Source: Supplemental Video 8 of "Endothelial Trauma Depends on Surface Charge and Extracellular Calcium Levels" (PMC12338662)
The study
Histones released into the blood in trauma and sepsis injure the endothelium. The authors expose endothelial cells to histones, or to the calcium ionophore ionomycin for comparison, and film calcium signals and plasma membranes, testing the role of calcium entry, extracellular calcium and surface charge.

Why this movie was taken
It is one of a set showing membrane movements after each agent; this one is histones (50 µg/mL in the methods; calcium level not given for this movie). Cells are cultured human EA.hy926 endothelial cells in FM1-43, a dye that fluoresces in lipid bilayers and normally does not cross the membrane but stains the inside of damaged cells. Top: full field in greyscale, about 490 µm wide, drawn in perspective. Bottom: the white box enlarged (insets 70-97 µm wide), in blue to green to white, presumably rising intensity. Captioned as a 20 min recording at 96x; methods give 1 frame per second. No clock is visible, and the delay after histone addition is not stated.

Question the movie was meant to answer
How do the shape, edges and dye staining of the boxed cell and its neighbours change over time, if at all, after histones?

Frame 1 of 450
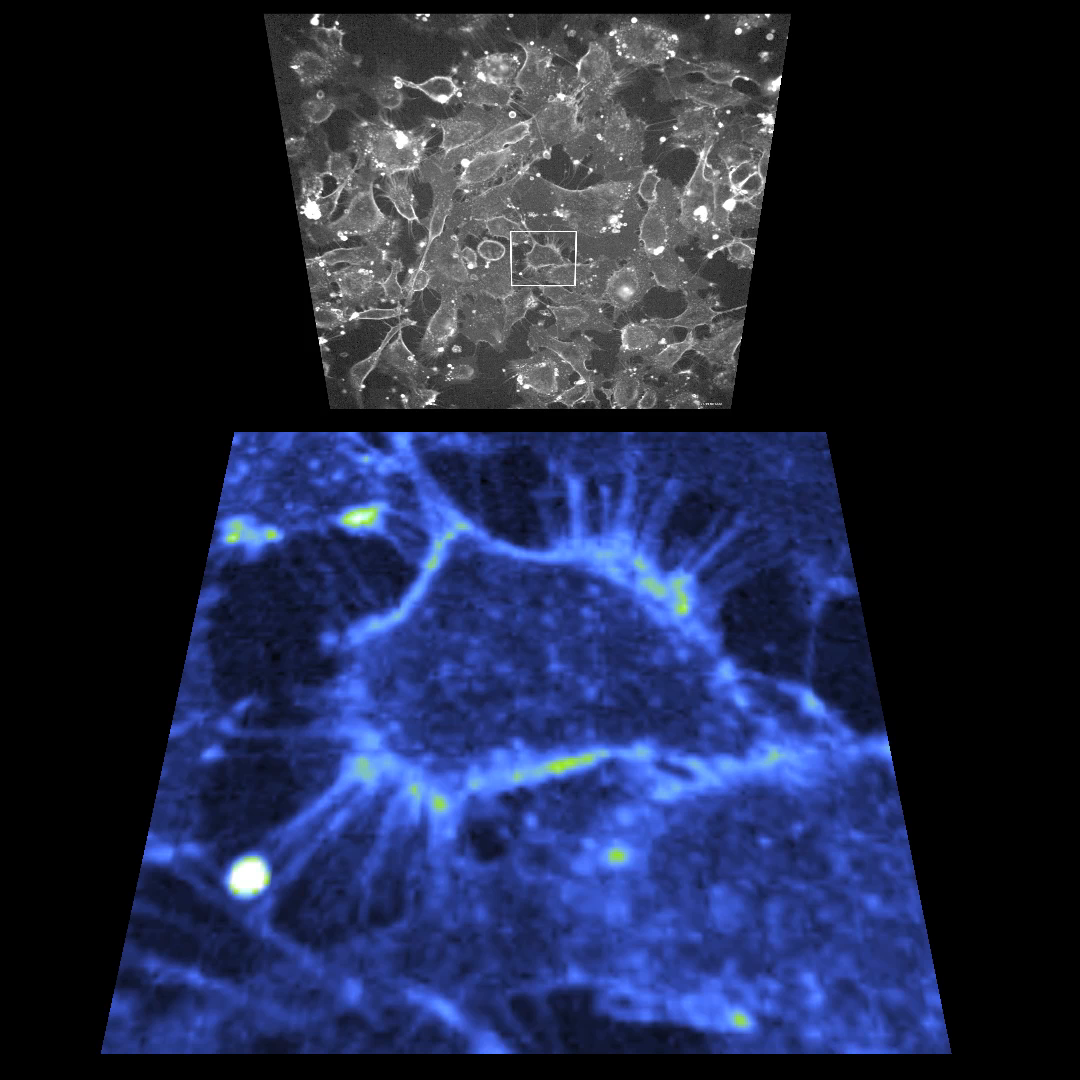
These endothelial cells, a human line modelling the lining of blood vessels, normally spread flat and hold on to the matrix and each other against the inward pull of their actomyosin cortex. Their plasma membrane keeps a steep calcium gradient, with far less calcium inside than out. Histones are strongly basic proteins that, in other work, bind anionic membranes, let calcium in and can permeabilise cells. The movie tests whether that injury reshapes the cell, and FM1-43 reports it: the dye lights the outer leaflet and floods internal membranes only if the barrier fails, although slow endocytosis can also carry it in as small spots.

The boxed cell still looks spread and its membrane largely intact, because FM1-43 outlines its margin while the interior stays dim with faint puncta. The margin is brightest where membrane is probably folded or overlaps a neighbour. Concave edges between anchored corners suggest tension, and fine fibres fan across cell-free gaps on two sides; these could be retraction fibres left by an edge that has already withdrawn, or filopodia. The layer is incomplete, and some cells elsewhere are rounded or carry bright bodies, so some damage may predate this frame. Since the delay after histone addition is unknown, this is not necessarily an untreated baseline.

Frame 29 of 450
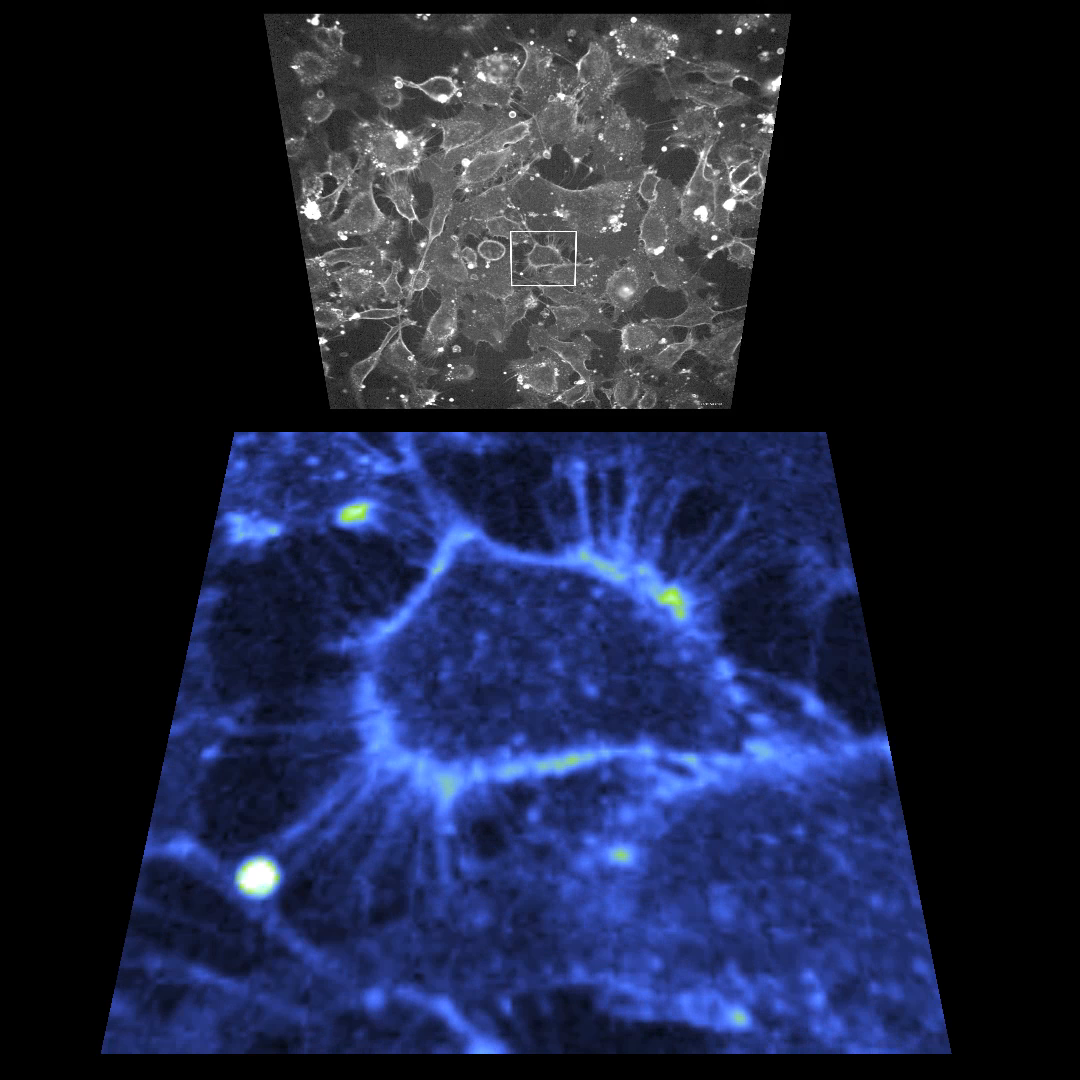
The boxed cell is slowly pulling in its free edge, while its membrane still appears to exclude FM1-43. Its left margin, facing the cell-free gap, moves inward by roughly 2 µm in about 110 s, and its projecting corner shrinks to a thin strand. The margin becomes a more continuous, rounded rim, while the edge along the lower neighbour barely moves.

Fibres stay stretched from the receding edge toward the substrate, which favours retraction fibres over newly extended filopodia on this side: the body withdraws while membrane remains attached at old adhesion points. The bright round body at the end of one bundle shifts by less than 1 µm and then holds still, so it gives no clear sign of being pulled along.

Actomyosin contraction, perhaps driven by calcium entry and myosin light chain phosphorylation, would explain this gradual movement, but weakened adhesion or ordinary tail retraction could too. The interior remains dim and punctate, so retraction here proceeds without detectable dye flooding.

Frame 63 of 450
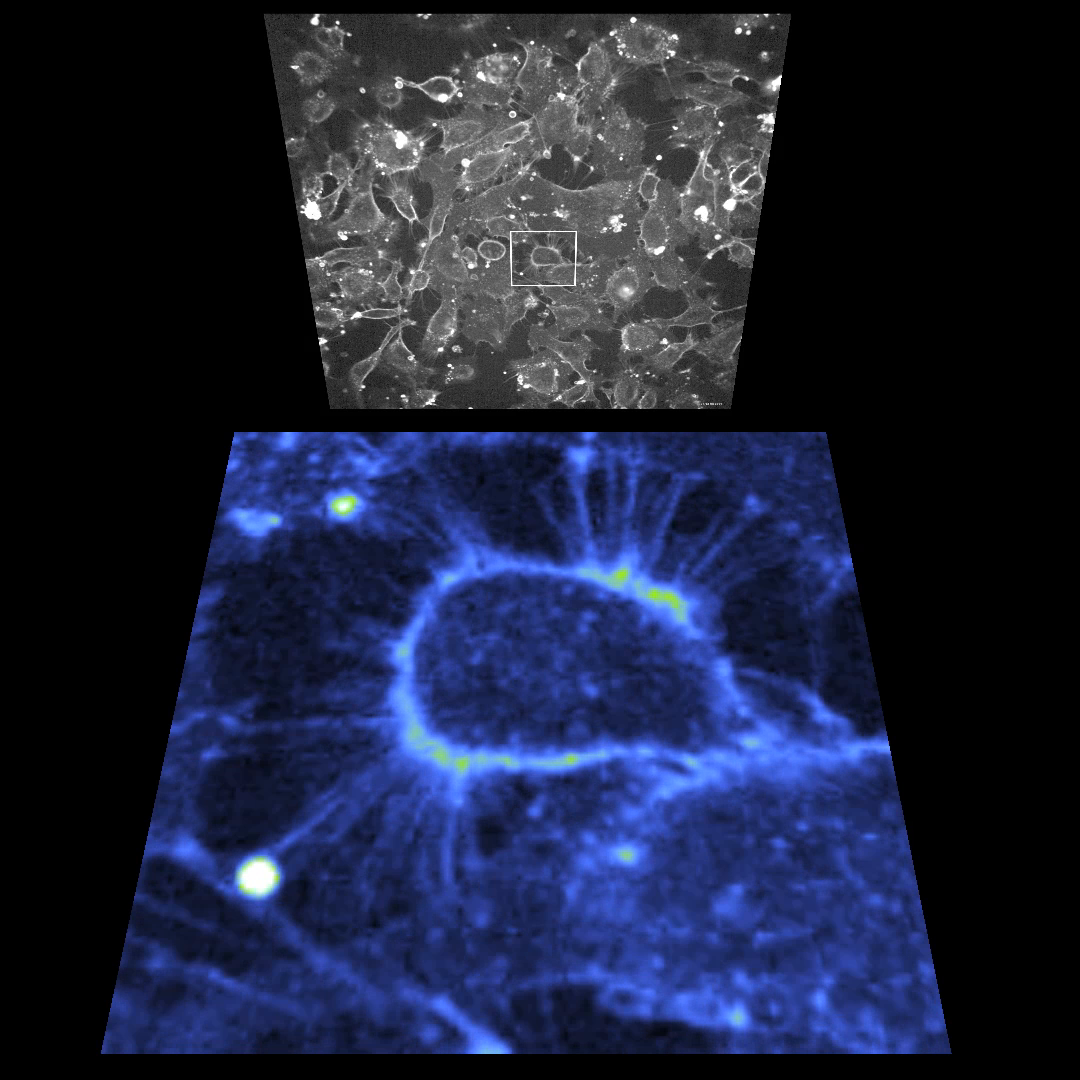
The boxed cell is losing its anchored corners and rounding up. Over about 135 s its gap-facing side withdraws roughly another 3-4 µm, and the straight or concave edges between corners give way to one smooth, outward-bowed contour. That suggests adhesions no longer pin the margin, so cortical tension, acting against internal pressure, sets its shape. Contraction and weakened attachment could each produce this.

Fibres remain spread across the ground the cell vacates, including at its lost upper corner, which strengthens the retraction-fibre reading. Retraction is one-sided: the opposite end keeps its strands and its contact with the lower neighbour, which hardly changes. The bright round body stays put while the edge recedes, so it is probably held by the substrate.

FM1-43 brightens along parts of the rim, probably where membrane folds or the edge steepens as the cell thickens. The interior remains dim, so rounding still precedes any visible barrier failure.

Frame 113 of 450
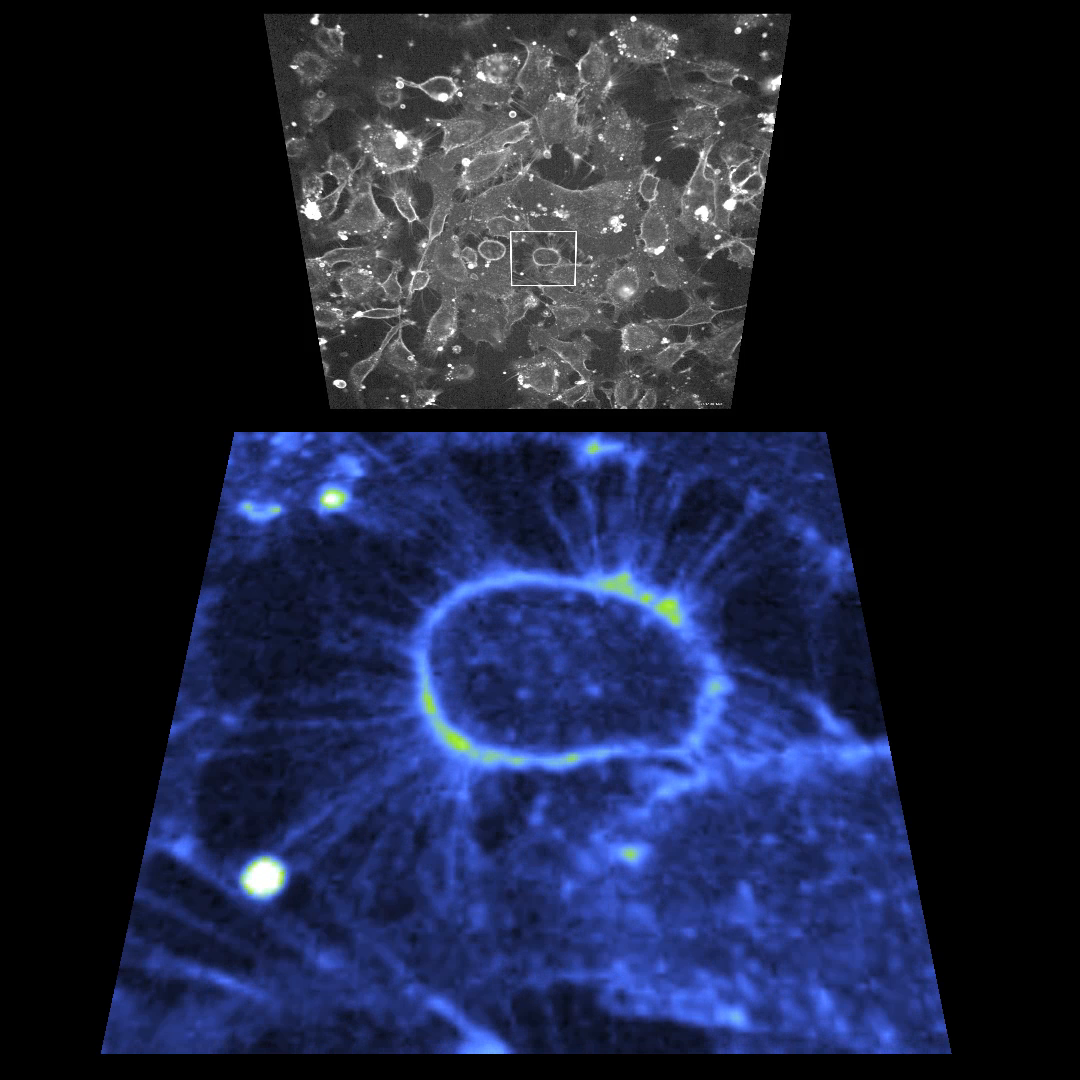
The boxed cell is now releasing its opposite end too, so retraction is no longer one-sided. Over about 200 s the tapered tail along the lower neighbour draws in by roughly 3 µm. Most of this happens in the first half of the interval, and the end then settles into a blunt, rounded margin. The gap-facing edge creeps inward only another 2 µm, more slowly than before, leaving a compact oval.

Fine fibres now bridge the space behind the vanished tail, as on the other sides, so the cell body probably withdraws while membrane tethers hold at old contacts. The lower neighbour keeps its spread shape, which points to differences in adhesion, tension or injury between cells.

FM1-43 strengthens along the gap-facing rim and persists where upper fibres converge, consistent with membrane gathering into folds or steep walls. The interior stays dim with scattered puncta, giving no sign of barrier failure.

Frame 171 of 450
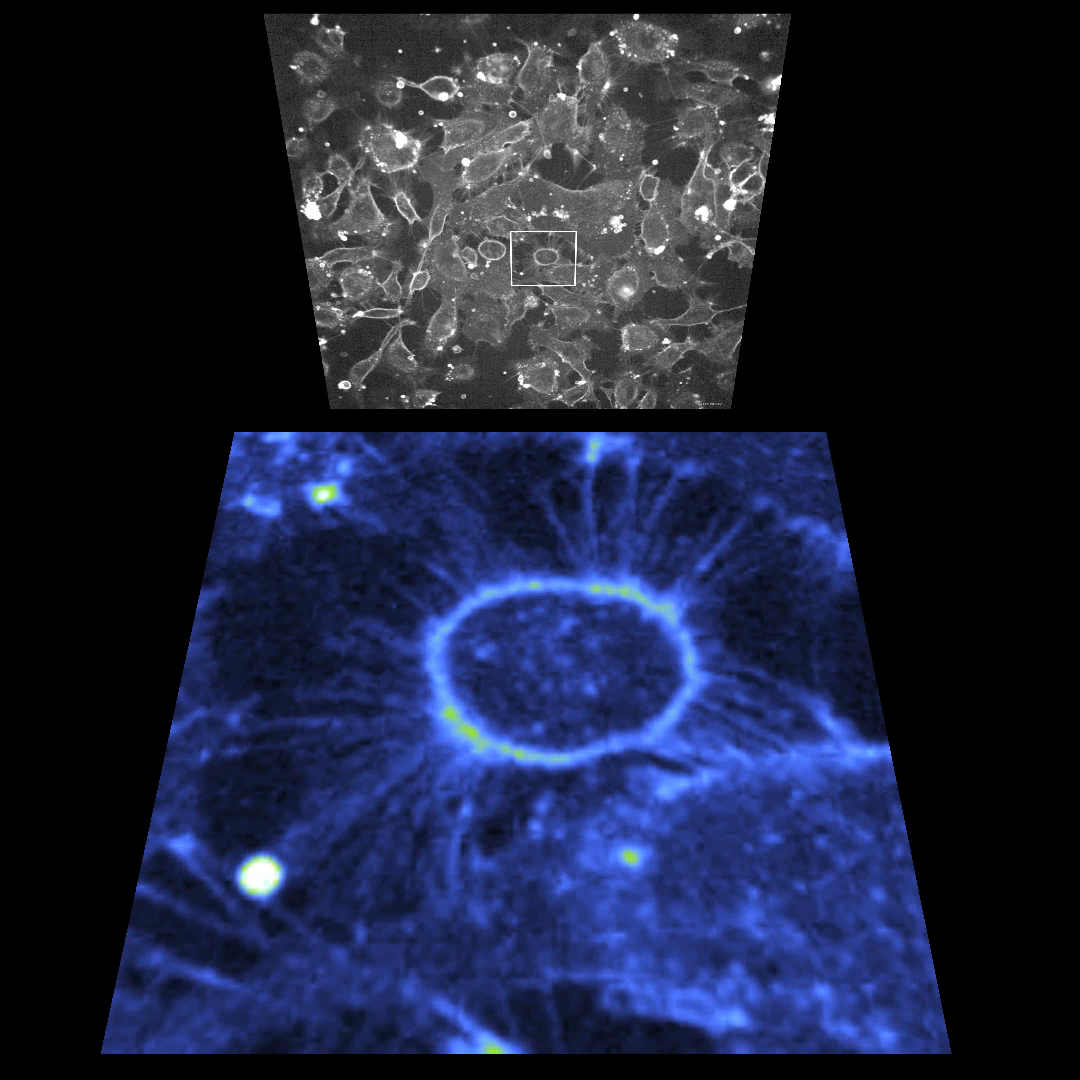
The boxed cell continues to round up, slowly, and now draws in from both ends. Over about 230 s the end facing its lower neighbour withdraws roughly 2 µm and the gap-facing edge about 1.5 µm. The blunt corner left by the tail smooths into a nearly elliptical outline, so the earlier "settled" end was only a slower phase. A cortex under tension with few anchors left would adopt this shape, though the movie cannot separate added contraction from lost adhesion.

Near-parallel fibres lengthen between the receding end and the neighbour's border, so membrane tethers apparently persist as the bodies separate. The neighbour stays spread.

FM1-43 patches where the upper fibres converge thin out into a more even rim, perhaps because folds at those attachment points flatten or redistribute as the edge rounds. The interior remains dim and punctate: retraction has slowed without visible dye flooding.

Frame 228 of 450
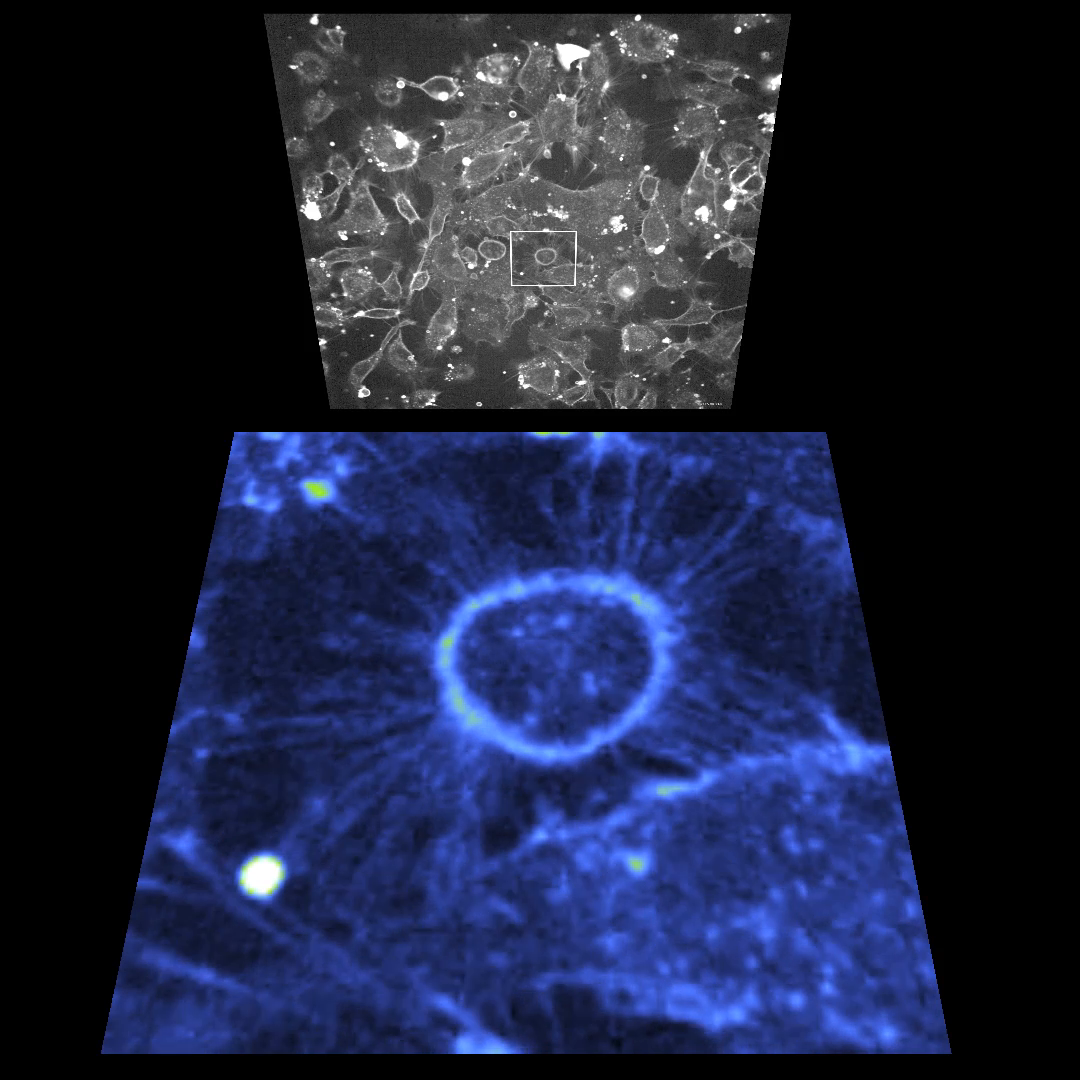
The boxed cell is close to losing its long axis. Over about 230 s the end where the tail was withdraws roughly 3 µm, against about 1 µm at the gap-facing edge, and the slight dent beside the neighbour bows outward. A near-circular outline fits cortical tension with few anchors left. Tiny ring-shaped bulges appear one after another at three places on the margin, each lasting up to about a minute; they are possibly small blebs where membrane lifts off the cortex.

The lower neighbour now shows a sharper free border as a cell-free gap opens, so it too may be retracting slightly, or merely be uncovered.

Near the upper edge of the full field, an intensely bright patch appears within about 16 s and stays. It is more likely dye-laden debris or a dead cell fragment settling onto the layer than a cell flooding in place: it arrives blurred with its shape already complete, then sharpens, lies mainly over ground that looked cell-free, matches no earlier cell outline and shows no nucleus. The boxed interior remains dim, with no sign of barrier failure.

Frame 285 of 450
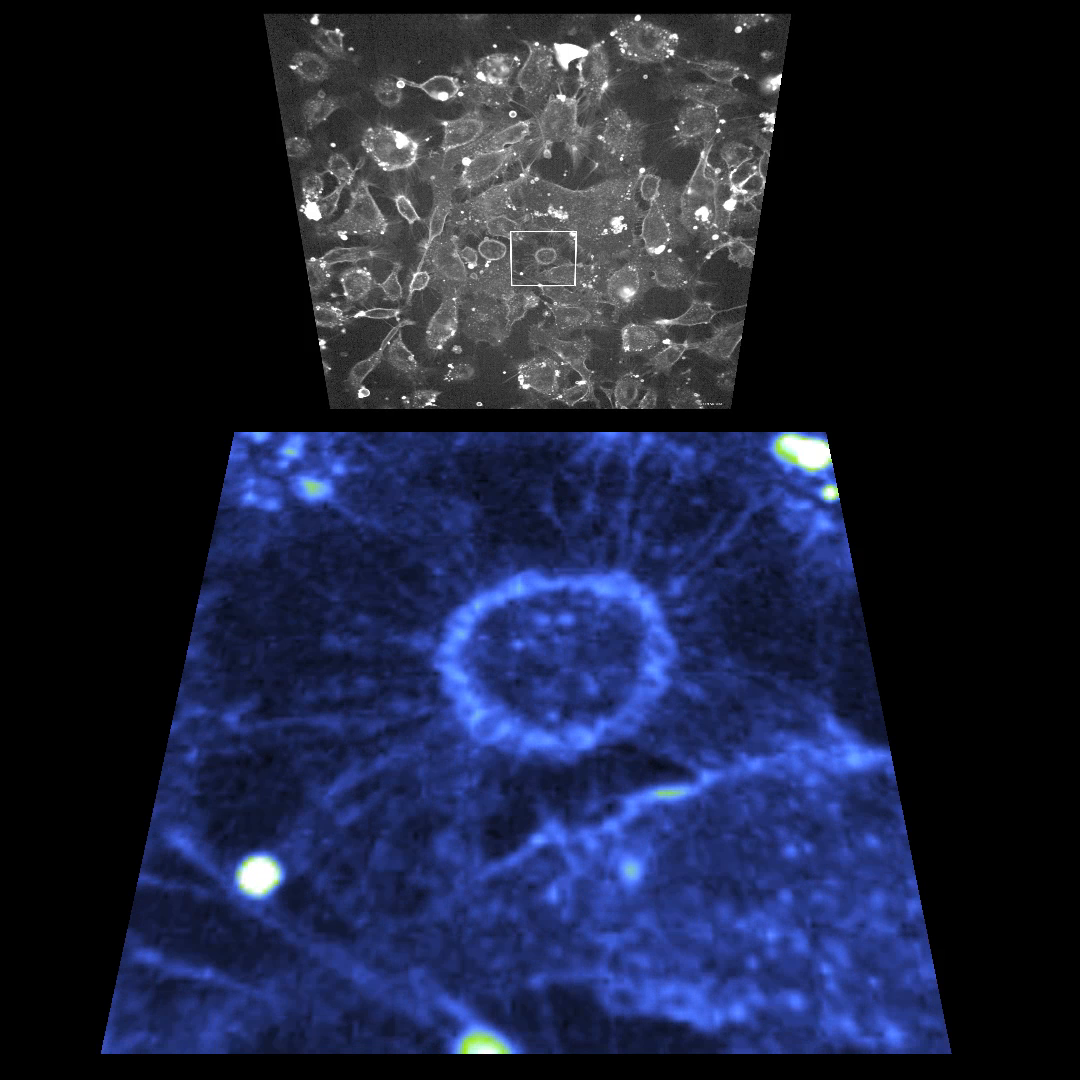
The boxed cell has largely stopped shrinking and is now blebbing: its outline moves little, but its smooth rim turns scalloped. Small bulges appear first along the upper and lower edges. Then a round bleb about 3 µm wide inflates on the side away from the gap within about 10 s, stays raised for roughly a minute, and has largely flattened by the end, when small bulges line most of the margin. This strengthens the earlier bleb reading.

Pressure from the contractile cortex probably pushes membrane out where its attachment to the cortex fails or the cortex tears. In other cells, actomyosin rebuilds under a bleb and pulls it back, with expansion over about 10-30 s and retraction over 1-2 min [PMC4632591]; the similar timing here suggests a still-active cortex. Calcium entry could drive both contraction and detachment, but is not measured here.

The bleb's lumen and the cell interior stay dim, giving no sign of FM1-43 flooding. Fibres toward the neighbour fade, perhaps as tethers detach, though a focus shift could contribute.

